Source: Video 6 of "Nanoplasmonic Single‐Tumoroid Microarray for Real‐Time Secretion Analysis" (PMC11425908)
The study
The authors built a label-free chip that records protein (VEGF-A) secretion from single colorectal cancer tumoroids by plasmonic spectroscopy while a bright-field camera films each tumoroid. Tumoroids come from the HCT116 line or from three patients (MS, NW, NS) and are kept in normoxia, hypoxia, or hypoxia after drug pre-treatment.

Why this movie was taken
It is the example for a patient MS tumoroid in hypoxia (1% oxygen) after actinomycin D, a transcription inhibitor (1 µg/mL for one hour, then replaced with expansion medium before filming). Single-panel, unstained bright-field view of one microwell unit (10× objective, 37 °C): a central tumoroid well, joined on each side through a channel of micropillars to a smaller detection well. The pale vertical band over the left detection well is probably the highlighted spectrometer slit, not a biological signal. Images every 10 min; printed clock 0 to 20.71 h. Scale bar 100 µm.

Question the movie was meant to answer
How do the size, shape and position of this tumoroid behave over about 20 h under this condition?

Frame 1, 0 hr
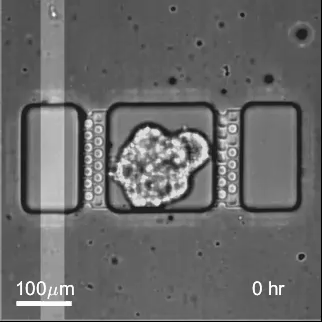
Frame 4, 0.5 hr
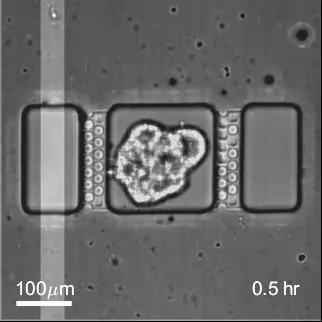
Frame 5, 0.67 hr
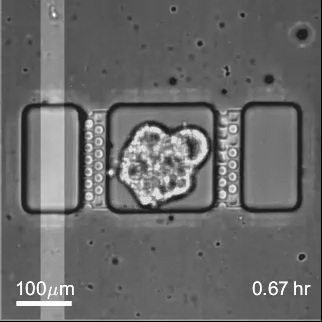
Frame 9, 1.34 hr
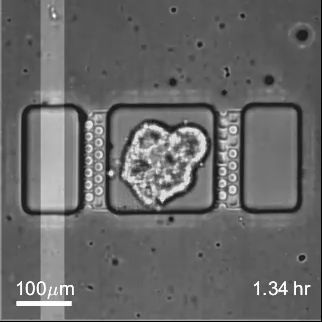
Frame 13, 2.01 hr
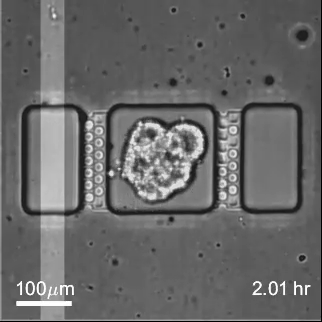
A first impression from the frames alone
A surface particle may mark the original bud-lobe junction, with the late cleft opening beneath it. Seen: a small speck sits on the bud near the notch from 0 h and stays there as the notch closes (to about 7 h). A feature at about the same place beside the top wall is visible around 16.5-17 h. After release, a stub on the freed surface travels with the tumoroid, and the bright cleft of 18.7-20.04 h lies just below it. Inference: if these are one feature, the late cleft is at the old lobe junction, so the lobes adhered without fully mixing. The notes treated speck, stub and cleft separately. Caution: a fixed speck also remains by the wall after release, and continuity through the wall-contact period is weak, so the stub may be a new strand.

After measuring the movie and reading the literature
Speck near a healed notch before cleft reappears
In one lobed tumour ball, the speck seen at the start fades, while a second speck beside the closing notch can be followed, with gaps, to a stub above a late bright seam, which hints but does not prove that two lobes touched without fully merging.

The first reader proposed that a speck near the notch between bud and neighbouring lobe persists from 0 h and later marks a reopening cleft. In this one tumoroid, the identity fails as stated, and the test of the boundary is mixed.

The 0 h speck (P1) sits on the bud's crest, about 30 µm from the notch. From frame 24 a second feature (P2) appears on the bud's notch-side shoulder. P1 and P2 are visible together in frames 24-32; P1 then fades (contrast 48 to about 9) while P2 is carried to the top wall by frame 43. The speck at 7 h is P2.

During wall contact a faint bump stays at x about 161, above an interior control in 55 of 62 frames and a mirrored control in 50 of 62, but it is lost in frames 92-99, shortly before release. A strand then spans the gap, and at frame 106 there is a wall-side speck and a tumoroid-side stub, as if it had torn. Tissue tracking places P2's foot within about 3 px of the stub at frame 113. A new strand at the same site would look alike because the tumoroid barely slid.

A bright seam starts under the stub, clearest in frames 112-121. Tracked back, its middle arrives within 1-3 px in x of the notch at frame 30, for all three window sizes; but its top arrives on the bud shoulder, 10-14 px away, and the notch tracked forward ends 9-14 px from the stub. In a ridge scan the outer rim beats the seam in most frames. The seam may be the old boundary or a crease made by the pull. Projected bright-field cannot show whether cells mixed.

No other movie of five shows a speck followed by a cleft. Surface specks are seen in 3 of 5. In MS hypoxia without drug a lobe blurs and reappears with a cleft, so the drug need not be involved.

The source paper plots only size, displacement and secretion, but Fig. 3c shows an MS tumoroid built of several lobes, so internal boundaries are ordinary here. Fig. S9 could not be opened. The nearest known result is PMC8097322, where smooth fused organoids kept interfacial discs; coated cancer spheroids that do not coalesce and ROCK inhibition blocking fusion also make incomplete merging unsurprising. What is left is a possible reappearance in one sample: modest interest.

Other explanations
1. New adhesion strand at the wall (about 30% for the stub). For: bump nearly fixed in the laboratory frame, lost at f92-99 and re-formed as a gap-spanning strand at f100-105; a wall-side piece remains. Against: P2 already occupied the same x at f43. The tumoroid hardly slid, so position does not separate the two.
2. Stub is P1 re-emerging (about 10%). For: P1 and P2 were 6-7 px apart; two marks near x 155 and 161 in f98-100; seam top back-tracks to x 171-174 at f30, where P1 was at (174,111). Against: P1 nearly vanished by f32-34; its foot is predicted near x 165 at release, 5 px from the stub.
3. Seam is a crease made by the pull, or a lumen or focus change, unrelated to the old boundary (about 45% for the seam, independent of the stub's identity). For: clear only after detachment, just under the pulled site; seam top misses the junction by 10-14 px. Against: seam middle back-tracks to the notch; a rounded right lobe like the old bud reappears.
4. Drift or repeated frames: rejected.

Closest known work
Nearest: PMC8097322 (passages opened): floating airway organoid aggregates gain a smooth contour while 'some interfacial discs remained' inside. Same: smooth contour with retained internal boundary. Differs: deliberate assembly of normal mouse organoids, histology, no reopening.
PMC8358442 (passages opened): coated 'blastuloid' ovarian cancer spheroids do not coalesce, 'moruloid' ones do; two-colour cells. Differs: separate spheroids, another tumour.
PMC6514079 (passages opened): chicken intestinal organoids rotate and fuse; ROCK inhibitor prevented fusion. The source medium contains thiazovivin (a ROCK inhibitor, established knowledge). Differs: normal embryo organoids in Matrigel.
PMC7387529 (passages opened): spheroid fusion departs from the liquid-drop model; reopening not in the passages read.
PMC10419262 and PMC11820107: not opened, seen only in searches 23 and 25.
Left as new: only the possible reappearance, in one live tumoroid, of a boundary after its notch had closed. Five literature searches found no speck used as a junction marker.

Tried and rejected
One-speck account rejected: P1 and P2 both visible in f24-32. Automatic notch detection was unreliable in bright texture and its values were not used. Truncated contact-band search and integer-step tracking were replaced. Automatic stub detection often locked on the wall speck, so stub positions are read from zooms. The ridge scan for the seam picked the outer rim first in 12 of 14 frames and does not prove the seam. Correlation chains over about 60-110 steps disagree by several px forward and back (lowest step correlation 0.79-0.95 in the seam back-tracks), so they cannot settle the boundary.

